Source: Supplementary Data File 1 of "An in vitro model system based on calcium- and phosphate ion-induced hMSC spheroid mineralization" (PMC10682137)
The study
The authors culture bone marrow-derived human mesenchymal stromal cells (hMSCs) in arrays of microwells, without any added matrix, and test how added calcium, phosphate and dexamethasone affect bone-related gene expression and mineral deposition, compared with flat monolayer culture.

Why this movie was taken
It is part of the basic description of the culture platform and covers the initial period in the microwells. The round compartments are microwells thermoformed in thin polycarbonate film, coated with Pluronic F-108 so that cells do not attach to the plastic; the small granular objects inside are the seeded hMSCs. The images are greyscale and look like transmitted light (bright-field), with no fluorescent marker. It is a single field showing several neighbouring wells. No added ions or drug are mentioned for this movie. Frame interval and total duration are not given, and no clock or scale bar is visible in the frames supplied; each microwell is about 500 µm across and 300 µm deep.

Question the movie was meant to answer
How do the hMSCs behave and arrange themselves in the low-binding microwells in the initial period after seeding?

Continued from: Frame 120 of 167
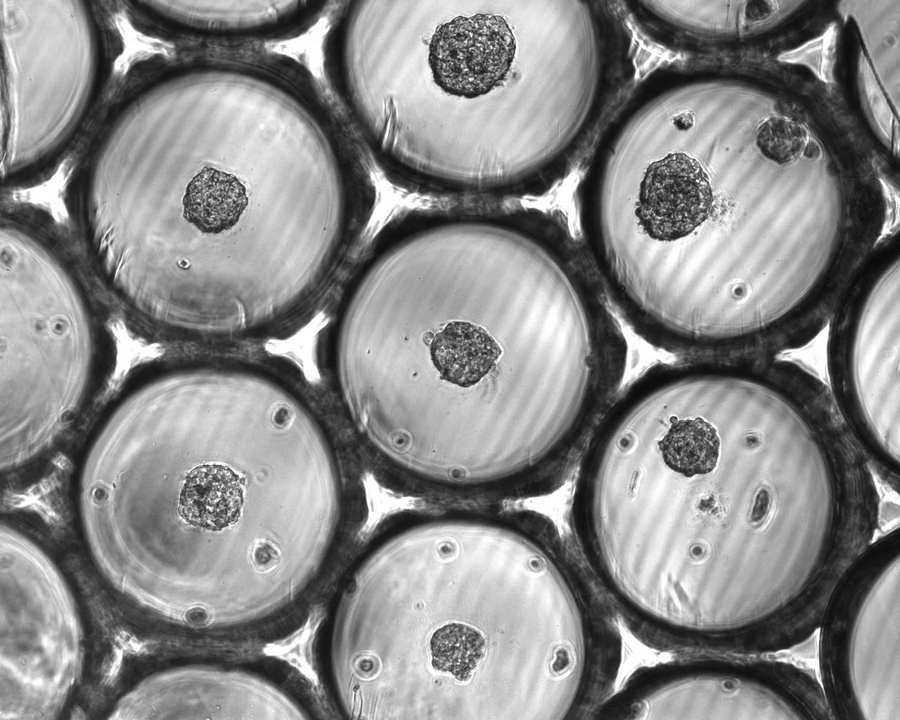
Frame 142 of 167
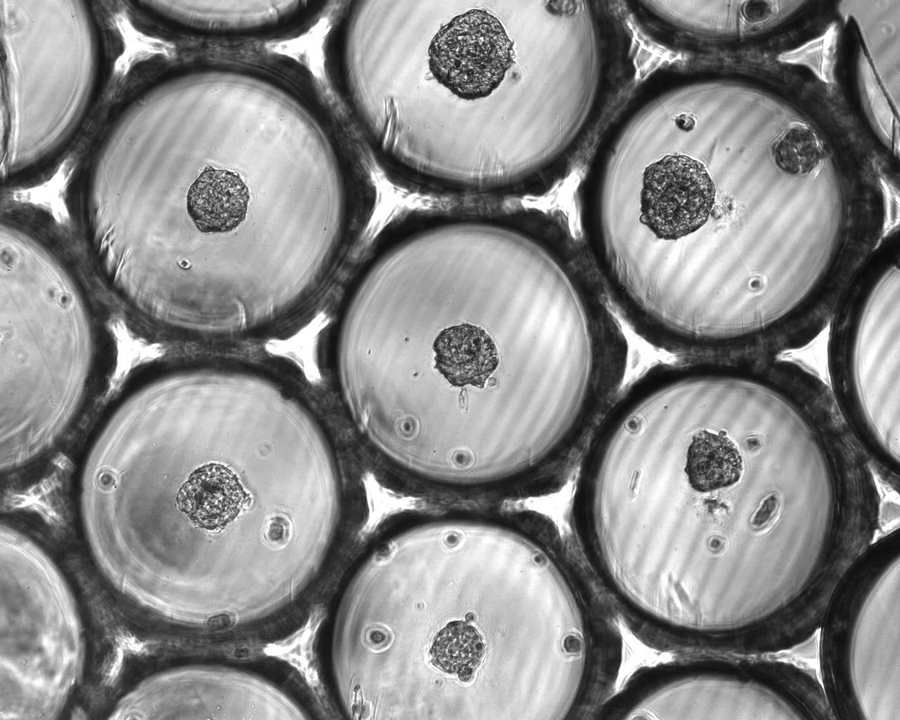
The main spheroids now nearly hold their size, probably because surface tension has come into balance with the packed cells' resistance to further compression. Their surfaces still change: the lower central spheroid carries small round knobs at opposite edges, which could be weakly held cells working loose, new attachments, or parts turned into view. The central spheroid loses its side knob and shows a bump and a thin projection on the opposite flank, consistent with continued turning, though one cell may be protruding.

The lower right spheroid shifts by roughly one to two cell diameters, mostly within one sampling step, and ends up nearly touching a fragment cluster. The move is again toward the well centre, suggesting slip on Pluronic. Loose cells in several wells drift in broadly the same direction, some toward spheroids and some away, which favours flow or another shared passive force over attraction.

In the upper right well, the wall clump meets cells along the wall and for a time carries a lobe on that side, which then evens out as the clump becomes rounder; it probably absorbed some of them. One round side cell still shows at its margin, partly hidden, so overlap at different depths explains part of this contact.

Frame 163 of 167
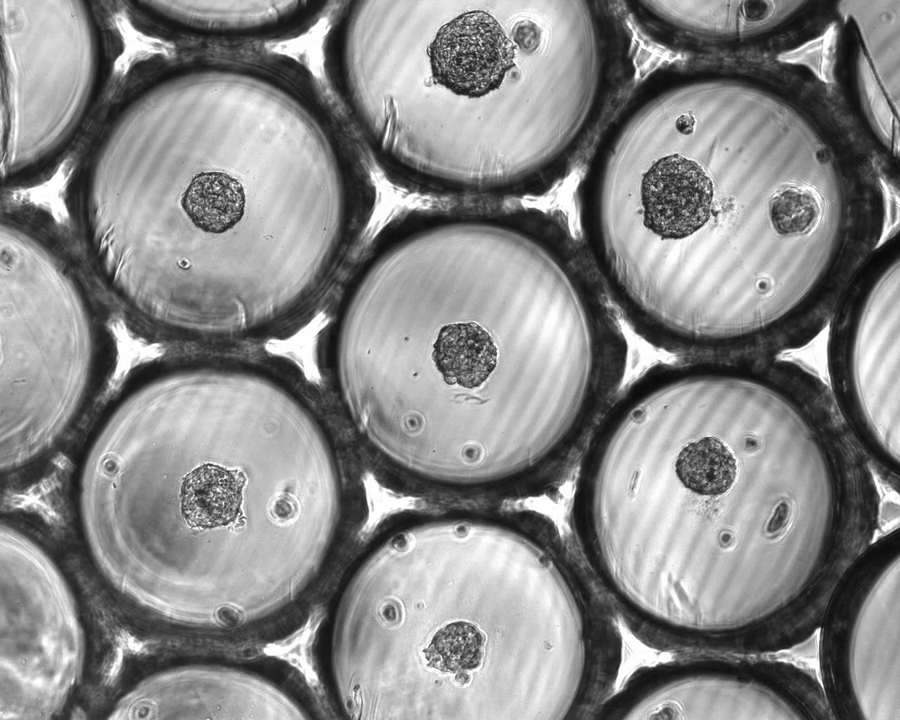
The main spheroids have settled into a stable size and are mostly refining shape. The lower right one turns, loses its corners and becomes nearly circular, and the upper left one loses its pointed edge. Cells there probably broaden their contacts under cortical actomyosin tension. The lower left spheroid lags, becoming squarer with ragged corners, so its edge cells may be less firmly bound.

Aggregates can still meet late. In the upper central well, a satellite slides inward from the wall until it reaches the spheroid's flank, but both keep distinct borders, so fusion is not shown. The upper right wall clump travels about 130 µm round the well and comes roughly 50 µm inward, rounder and smoother, while single cells drift in a different direction; gravity may help draw this heavier body down the concave wall. As it leaves, the side cell it had partly covered is left behind in place with its outline intact, so that cell was overlapped and not absorbed.

Thin strands now lie free beneath the central spheroid, making debris likelier than the protruding cell I suggested.

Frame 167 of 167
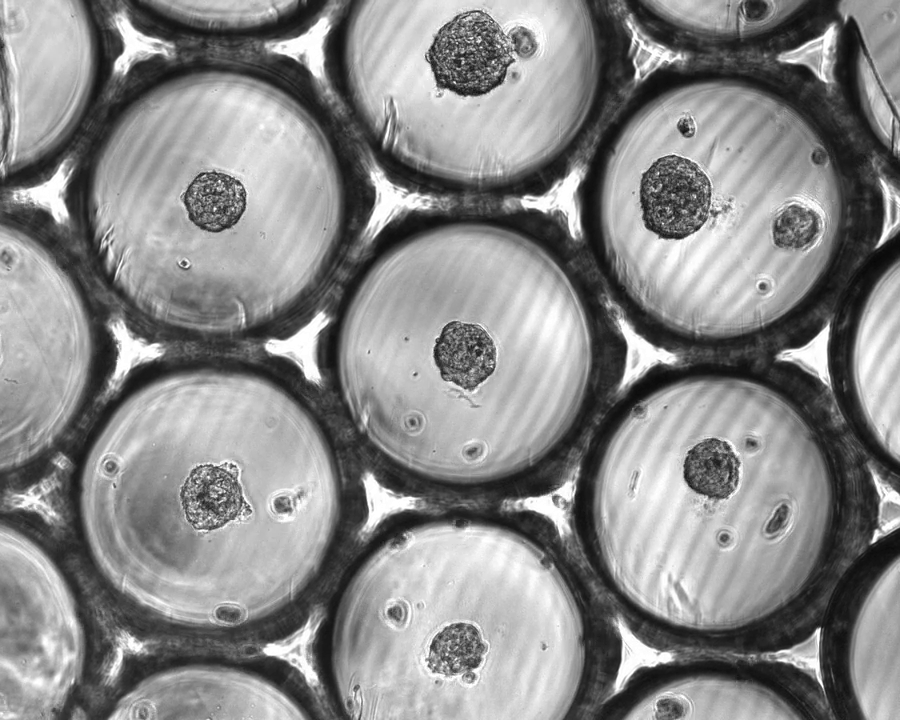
The main spheroids keep nearly the same size to the end, so the cells' surface tension and their resistance to packing remain roughly balanced, while the surfaces stay mobile. The lower central spheroid draws in much of its ragged side and rounds up, probably as edge cells settle in or turn out of view, but still carries a round knob at its lower edge. The lower left one still has two side projections, one now a sharper point, so its edge remains poorly integrated. The lower right spheroid shifts slightly and becomes a little oval, consistent with turning on Pluronic.

The upper central satellite presses closer to its spheroid, yet a border persists, so contact has not become fusion. The upper right clump slides along the wall side rather than farther inward, which weakens my gravity explanation and leaves flow plausible. The central spheroid's tapered lower end now meets the strands, so whether these are debris or cell processes is again open.

Overall, hMSCs here assemble by mutual adhesion and compaction, but isolated cells and satellites can remain outside.

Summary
Human mesenchymal stromal cells, denied attachment by Pluronic, turn to one another and build small tissues. No time interval is given, so times are frame numbers; the movie holds only 40 distinct images, each shown for about four frames, so a step between two images has no known speed. At frame 1 the cells are round and lie loosely as a disc in most wells. By frames 9-22 they stick in patches and form branched, lobed clusters, which loose settling alone would not explain. Most of the footprint is lost in this gathering: the upper left group narrows from about 305 µm across at frame 1 to 190 µm at frame 22. Between about frames 22 and 48 the clusters compact, that group reaching about 135 µm. Cadherin or integrin-matrix adhesion and actomyosin tension probably drive this, but none was labelled. Some weak bridges break as the groups contract. From frames 48 to 82 edge cells sink in and outlines round up, as in a viscous drop. Later the main spheroids nearly hold their size, while their surfaces still change and some bodies turn, creep or slip. Satellites and single cells remain outside to frame 167.

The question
The cells settle, adhere in patches, compact, and usually form one main rounded spheroid per well, about 120-180 µm across in the wells that can be judged, with excluded cells or satellites in several wells. The movie answers this clearly for arrangement: frame 1 shows loose discs, frame 22 branched clusters, frame 48 compaction, and frames 120 and 167 settled spheroids. Wells differ in pace; the lower left group stays ragged, and the upper right well keeps separate aggregates. The answer is partial for mechanism and rate. Adhesion molecules, tension, matrix and viability are not shown, real time is unknown, and a single transmitted-light view cannot establish height or internal structure.

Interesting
1. Aggregates may lose readiness to fuse. Upper right satellites in contact by about frames 69-73 had merged by frame 82, but the upper central satellite reached its spheroid only at about frame 159 and kept a border at frame 167. That contact lasted at most three images, so brief contact is as good an explanation as surface maturation; different depths are another. Confidence is low. Bring aggregates of known ages together and follow fusion in three dimensions.

2. Some cells remain outside although others compact nearby. Many drift past spheroids out of focus and in a shared direction, so some may never touch; others may be dying or poorly adhesive. One drifting cell did join a satellite (lower right, frames 60-78). Their exclusion is clear, its cause uncertain. Combine viability dyes and cadherin staining with replacement of excluded cells onto fresh spheroids.

3. Three spheroids shift by about 40-55 µm toward their well centres between consecutive images (upper left, frames 95-99; lower central, frames 103-108; lower right, frames 129-133), the first two after creeping the other way. The different times argue against one jolt to the plate and suggest release of weak anchors. Movement is certain, the cause is not; flow and gravity could contribute. Track beads alongside spheroids, and compare myosin inhibition and different coatings.

